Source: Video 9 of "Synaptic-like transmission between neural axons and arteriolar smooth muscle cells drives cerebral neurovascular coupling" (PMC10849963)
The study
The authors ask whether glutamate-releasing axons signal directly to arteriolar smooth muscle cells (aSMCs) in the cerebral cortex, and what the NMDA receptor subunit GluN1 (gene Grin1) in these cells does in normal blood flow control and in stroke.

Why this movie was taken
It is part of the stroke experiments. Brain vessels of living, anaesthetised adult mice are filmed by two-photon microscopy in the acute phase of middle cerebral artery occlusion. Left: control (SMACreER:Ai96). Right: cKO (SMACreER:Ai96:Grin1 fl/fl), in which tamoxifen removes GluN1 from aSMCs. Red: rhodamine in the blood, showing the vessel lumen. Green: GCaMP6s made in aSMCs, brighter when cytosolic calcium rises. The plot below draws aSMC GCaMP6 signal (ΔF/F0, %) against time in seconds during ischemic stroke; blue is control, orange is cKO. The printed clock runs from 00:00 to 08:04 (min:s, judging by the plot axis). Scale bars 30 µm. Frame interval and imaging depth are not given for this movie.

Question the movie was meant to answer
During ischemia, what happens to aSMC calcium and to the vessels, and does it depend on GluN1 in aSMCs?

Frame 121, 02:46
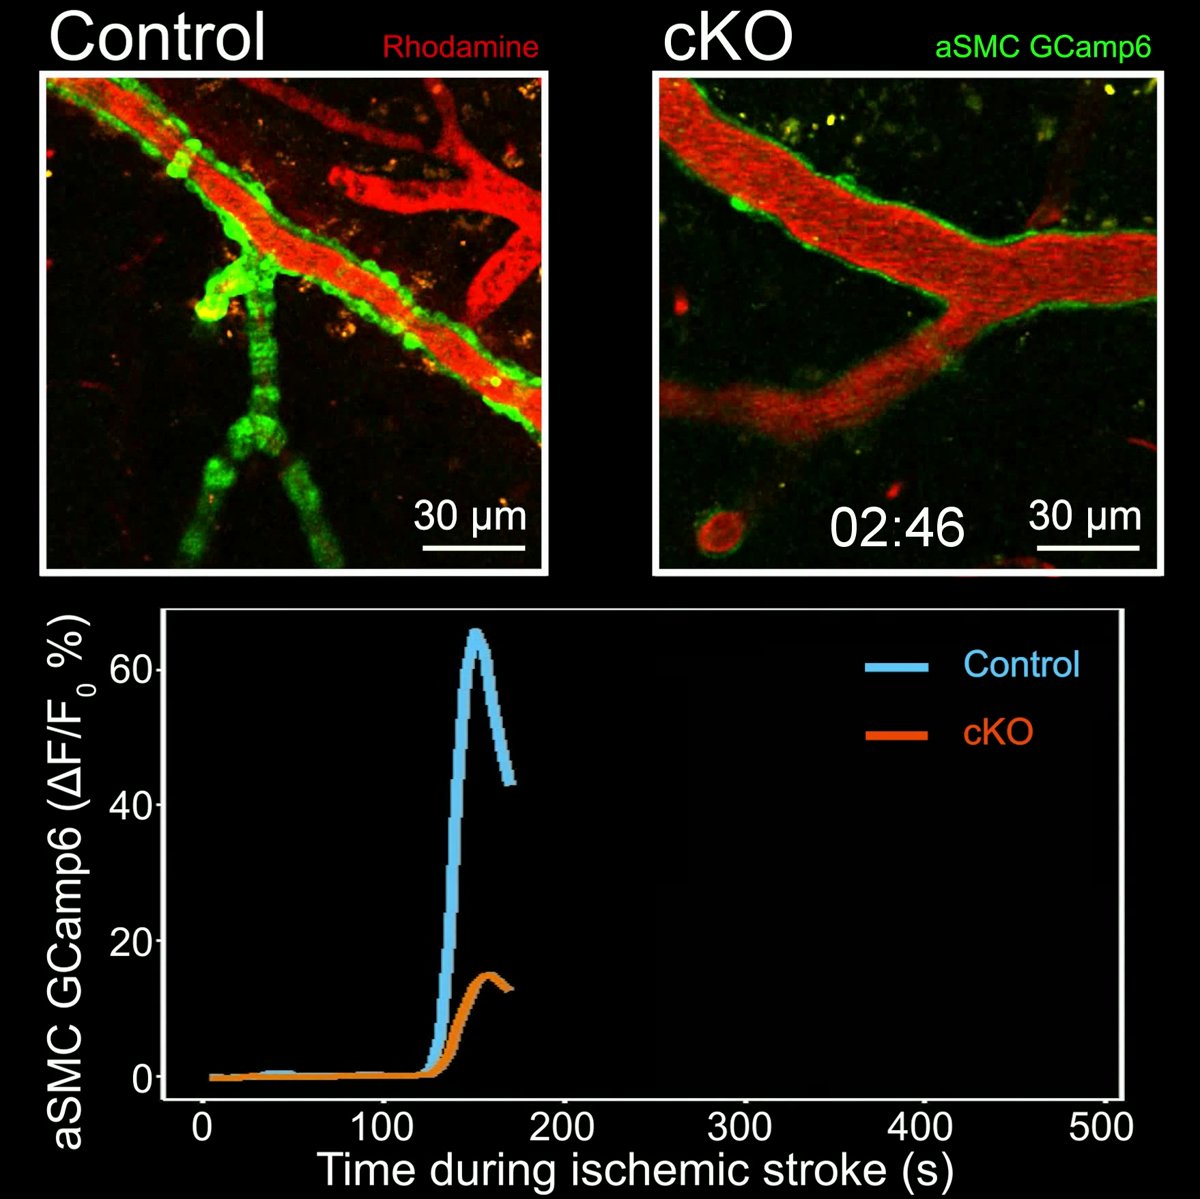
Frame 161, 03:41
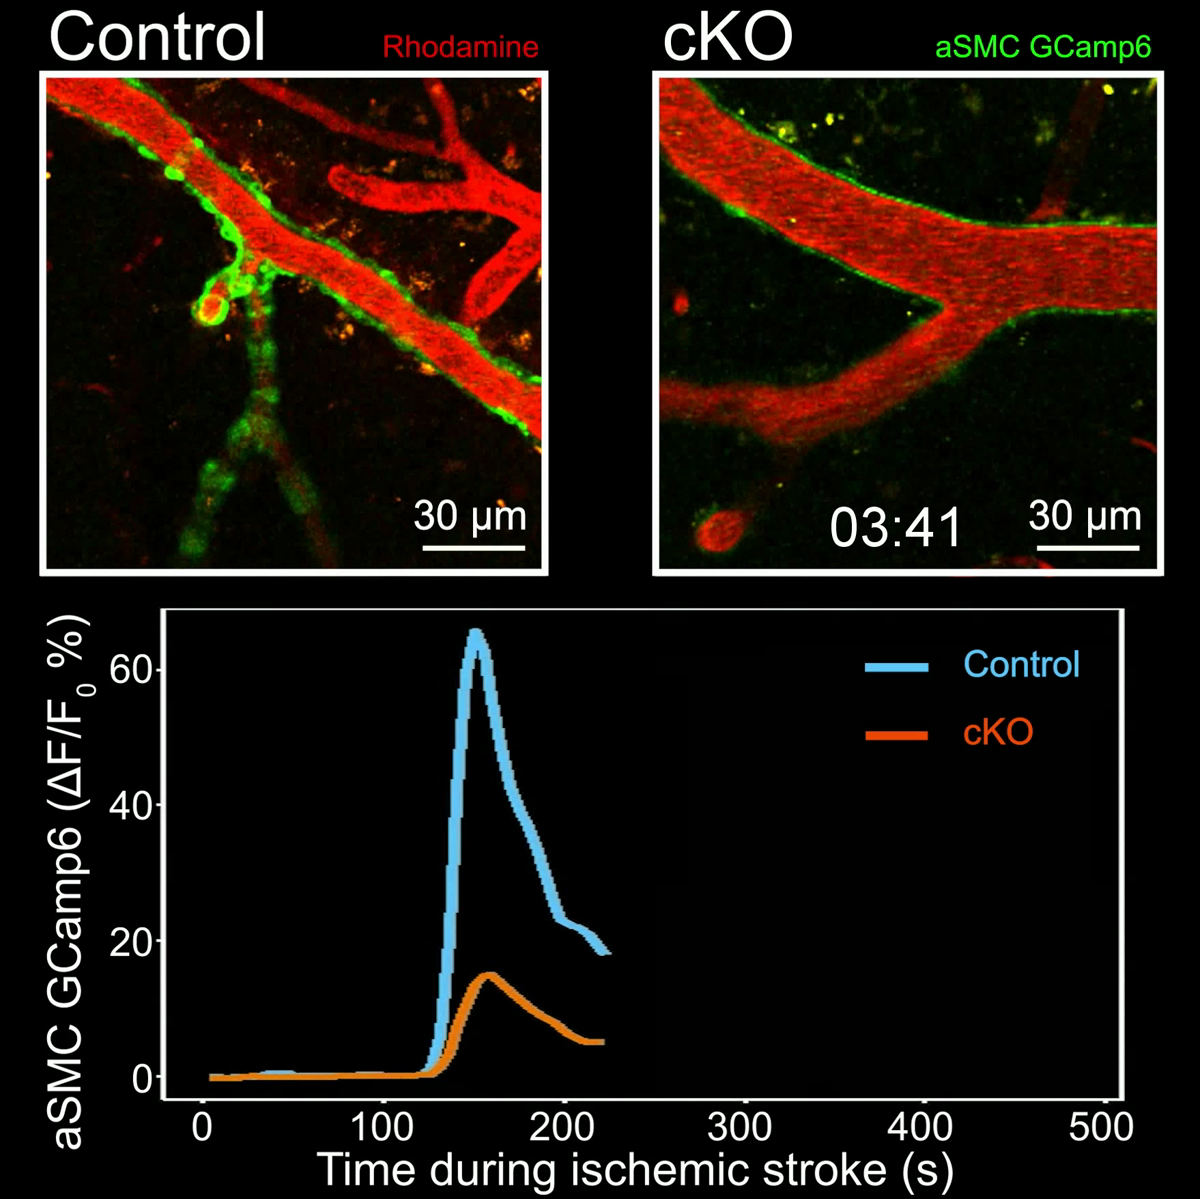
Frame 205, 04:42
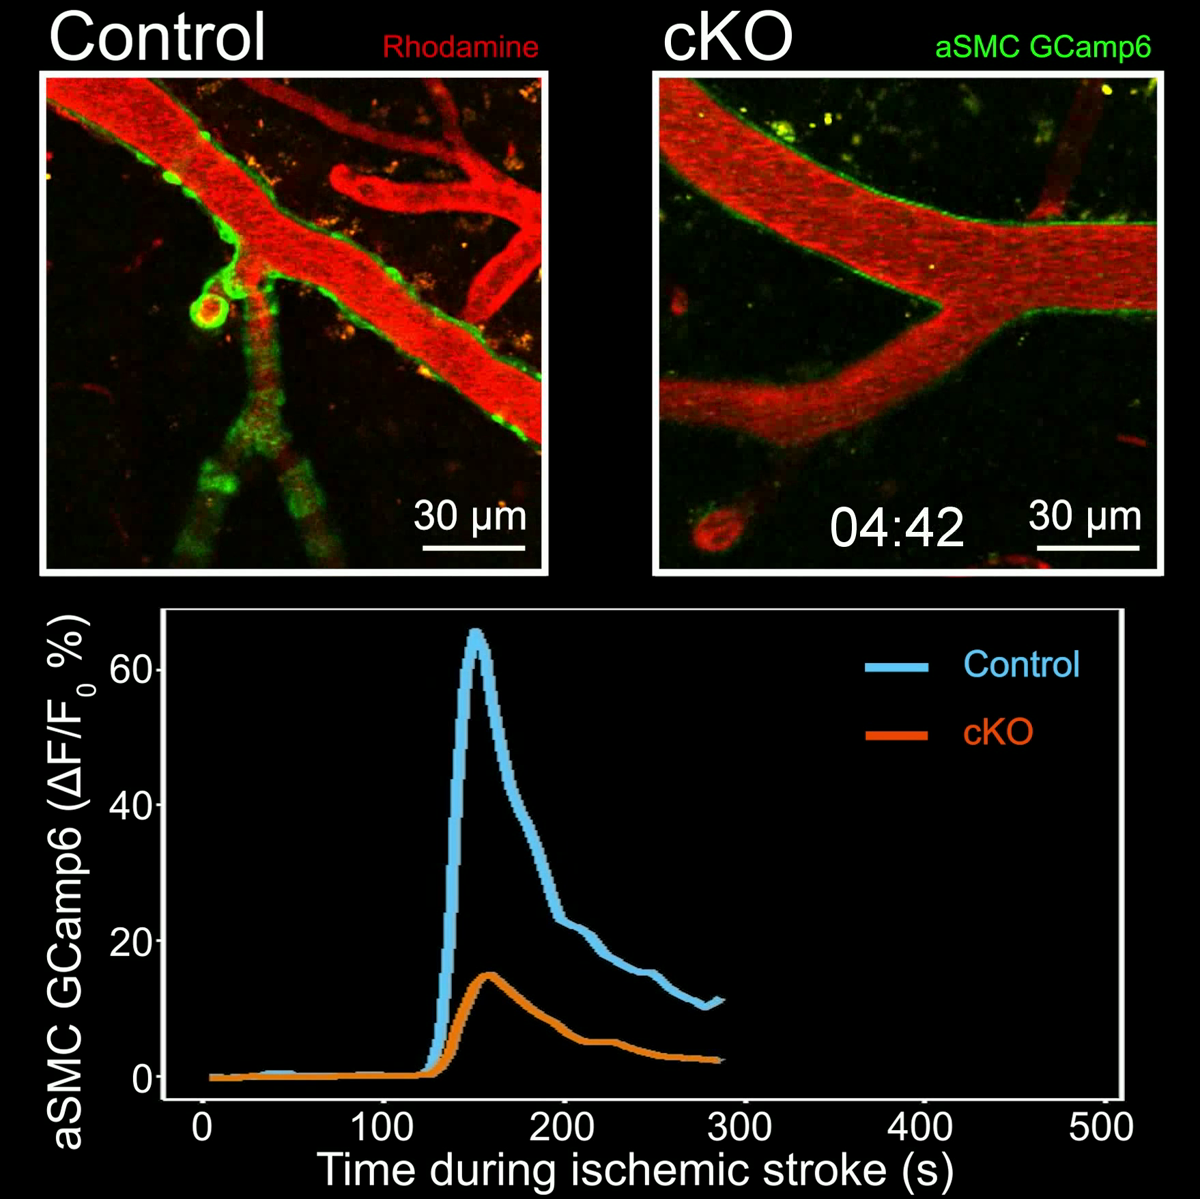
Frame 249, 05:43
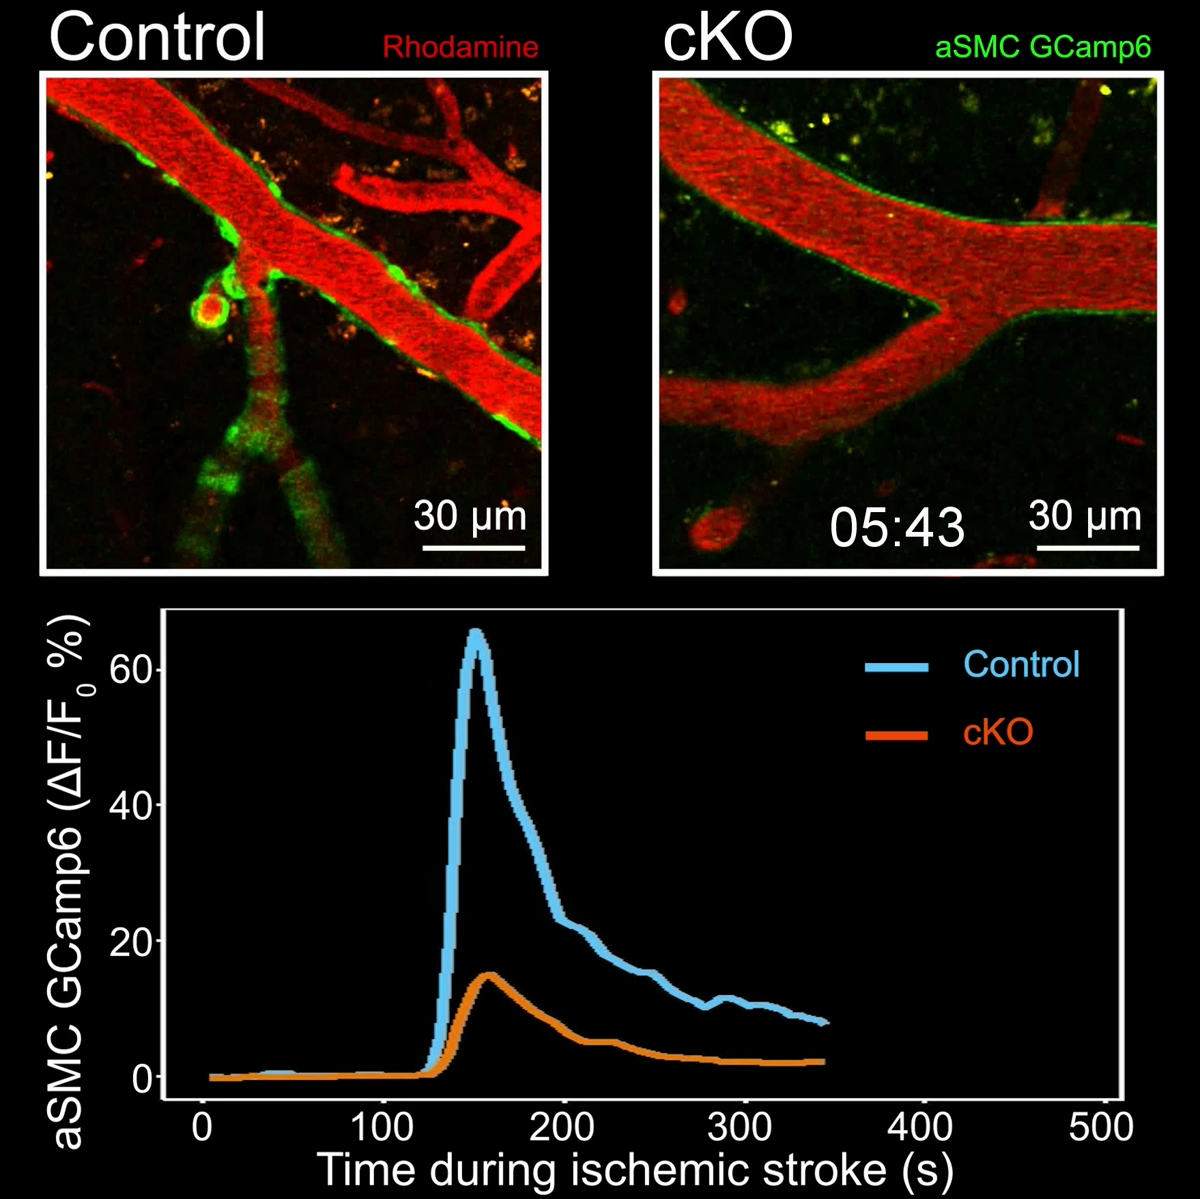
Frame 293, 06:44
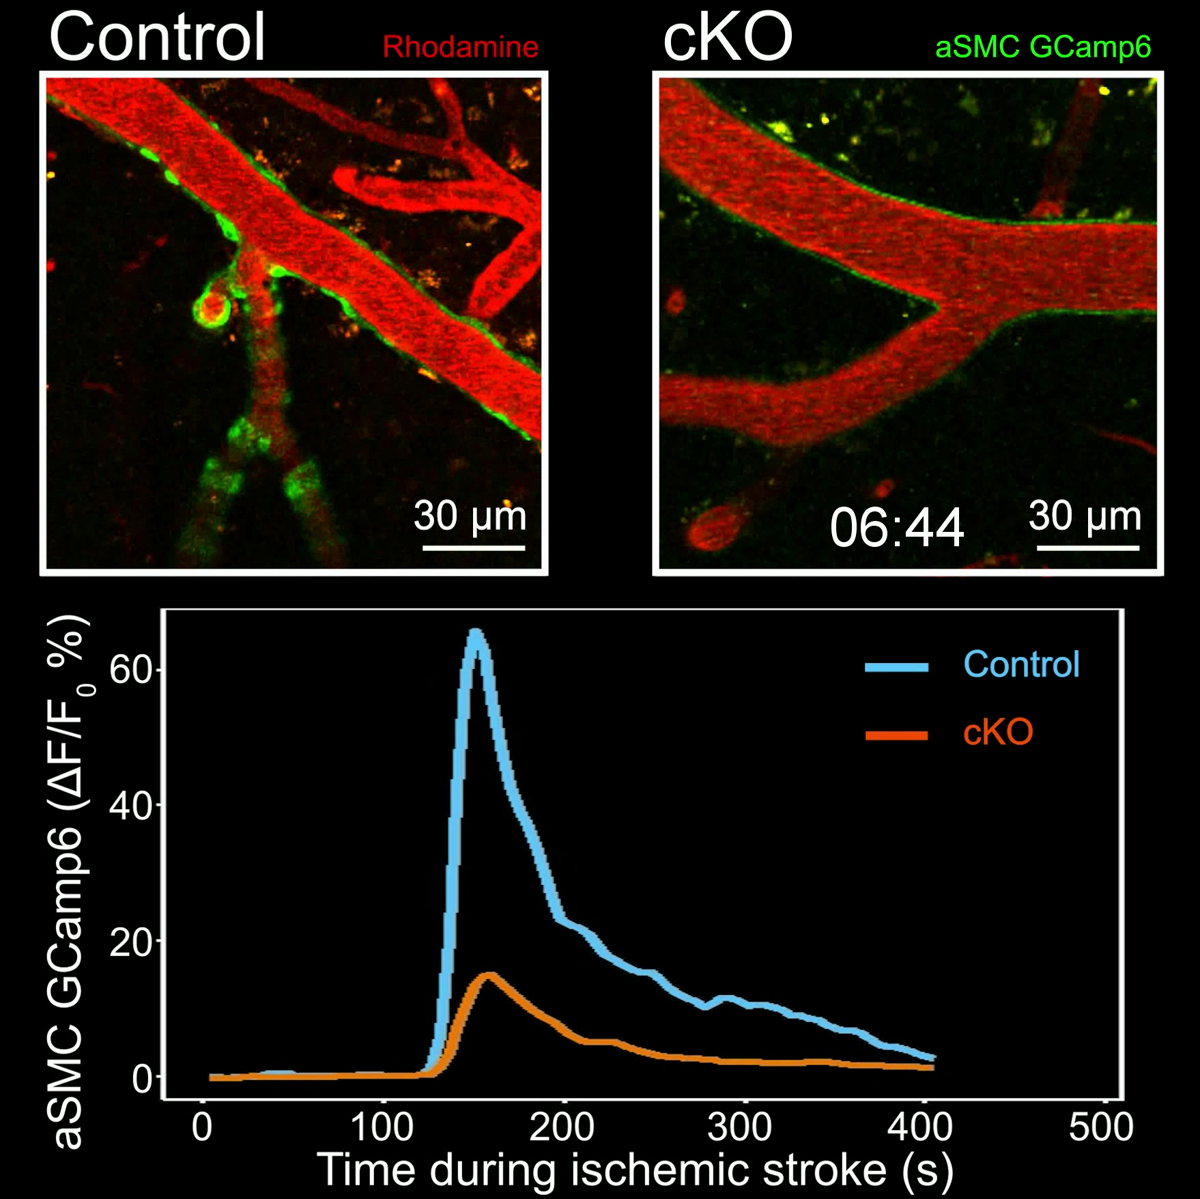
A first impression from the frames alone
Lumen width and average calcium follow different paths on the way down. Both calcium traces halve from peak in similar times, but the cKO trunk regains half of its lost width within about 15 s of its narrowest point and control only after 75-100 s. Control still ends about 20% narrow when its average is near baseline. Known mechanisms that could separate force from calcium include calcium sensitization through Rho-kinase, slow detachment of contracted muscle, and low inflow pressure after deep closure. Inference: GluN1-driven calcium may switch on a lasting contractile state in addition to a larger transient.

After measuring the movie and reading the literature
Slow reopening, with calcium still raised locally
After a stroke-related wave shuts a normal brain arteriole, this vessel reopens slowly and incompletely while a GluN1-deleted one springs back, but the normal vessel's own wall signal is still raised, so the movie cannot show that force outlasts calcium.

The decisive question, whether force outlasts calcium in the same muscle, cannot be settled from this movie.

What is seen is a difference in reopening. The control trunk closes to about a third of its width and the GluN1-deleted trunk to 0.53-0.62. Half the loss returns after 76-141 s at 17 of 17 control positions and 15-22 s at 17 of 17 cKO positions; control ends about 20% narrow, cKO at full width. These positions come from one vessel per genotype.

The first reader set this against printed calcium curves, which do halve alike, 39 and 41 s after peak. But the control curve is not the filmed vessel: panel green rises 289% rather than 63%, and is still 48% up near the end. Late wall green is above baseline at 17 of 17 control positions, and at 14 of 17 after a crude correction for wall thickening. The premise that control is narrow with calcium near baseline therefore fails in its own vessel.

That does not prove calcium holds the vessel shut. Seven of 17 cKO positions also keep raised green at full width, and corrected green in the downstream control segment halves by 158 s, well before width. Both fields change focal plane at the event. A symmetric lag favoured 3-5 s, but a quick-on, slow-off filter, the proper form of a contractile latch, fits better in 4 of 4 segments, with longer release in control (30 and 120 s) than cKO (20 and 12 s). The gain is small and long release makes the fit nearly automatic; a synthetic 20 s latch looks much like the data. A lasting contractile state is neither shown nor excluded.

The width difference recurs in Video 8: half recovery about 45 s in control and 19 s in cKO. It is plotted for 10 and 9 arterioles in Fig. 8d, without rate analysis in the passages I read. It is not a rule: the Fig. 8e control reopens halfway in about 17 s while its wall is still bright, so slow half-recovery holds in 2 of 3 control vessels examined. Extended Data Figs 9 and 10 add equal resting diameters and later outcome, not recovery.

Lingering narrowing from lingering muscle calcium has been modelled after spreading depression. What is left as new is small: raised wall signal in one narrowed control vessel. Ratiometric calcium with lumen in many vessels, and a Rho-kinase inhibitor after the peak, would be needed.

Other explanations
1) Lasting contractile state (Rho-kinase sensitization, slow detachment), about 20%. For: slow release fits better in 4 of 4 segments and longer in control; at equal green the falling limb is narrower than the rising limb in control. Against: memory parameter poorly determined and also present in cKO; the Fig. 8e control vessel, closed to about a quarter by eye, regains half its width in about 17 s while its wall is still bright. No inhibitor or force measure; untestable here.
2) Deeper closure, low inflow pressure, vessel-to-vessel variation, about 22%. For: one vessel per genotype; Fig. 8e control is fast; pressure and flow unmeasured. Against: from 0.62 of baseline, control needs about 160 s to reach 0.805 (upstream) and cKO about 19 s; within cKO, minima of 0.50-0.73 recover equally fast.
3) Focal shift or swelling giving an off-centre cut, about 13%. For: permanent landmark change. Against: cKO shifts too yet returns to 1.00; Video 8 and Fig. 8d show the deficit with another label.

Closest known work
PMC10849963 (source, opened): nearest. Fig. 8d already plots slower, incomplete control recovery. Left as new: only the same-vessel comparison, showing raised wall green in one narrowed control vessel.
PMC7416967 (opened at passages): model attributing hour-long vasoconstriction after spreading depression to persistently raised smooth muscle calcium, noting the lack of such measurements. Same: lingering narrowing from lingering calcium. Differs: model, hour scale, no GluN1.
PMC10942987 (opened at passages): same reporter, stroke, KCl-triggered depolarization with smooth muscle calcium rise and constriction. Differs: 22 h reperfusion, oscillations, no GluN1 knockout, no recovery analysis in the passages read.
PMC9057602 (not opened, abstract): calcium-gated chloride channel amplifies pericyte calcium and constriction in ischemia. Differs: pericytes.
PMC12650322 (not opened, abstract): review of Rho-kinase tone independent of calcium; general mechanism only.

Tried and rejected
My earlier claim that a memory of 20 s or more is ruled out: withdrawn; it held only for a symmetric filter and fails for quick-on, slow-off filters. Geometry-corrected green: poor fit without slow release in 4 of 4 segments. Printed curves as calcium: control error 0.020-0.030, worse than local green but not decisive. Exponential fits hit bounds in control, not interpreted. Late rhythm: no stable period (10-25 s), dropped. cKO downstream green: too contaminated by lumen bleed-through for timing.

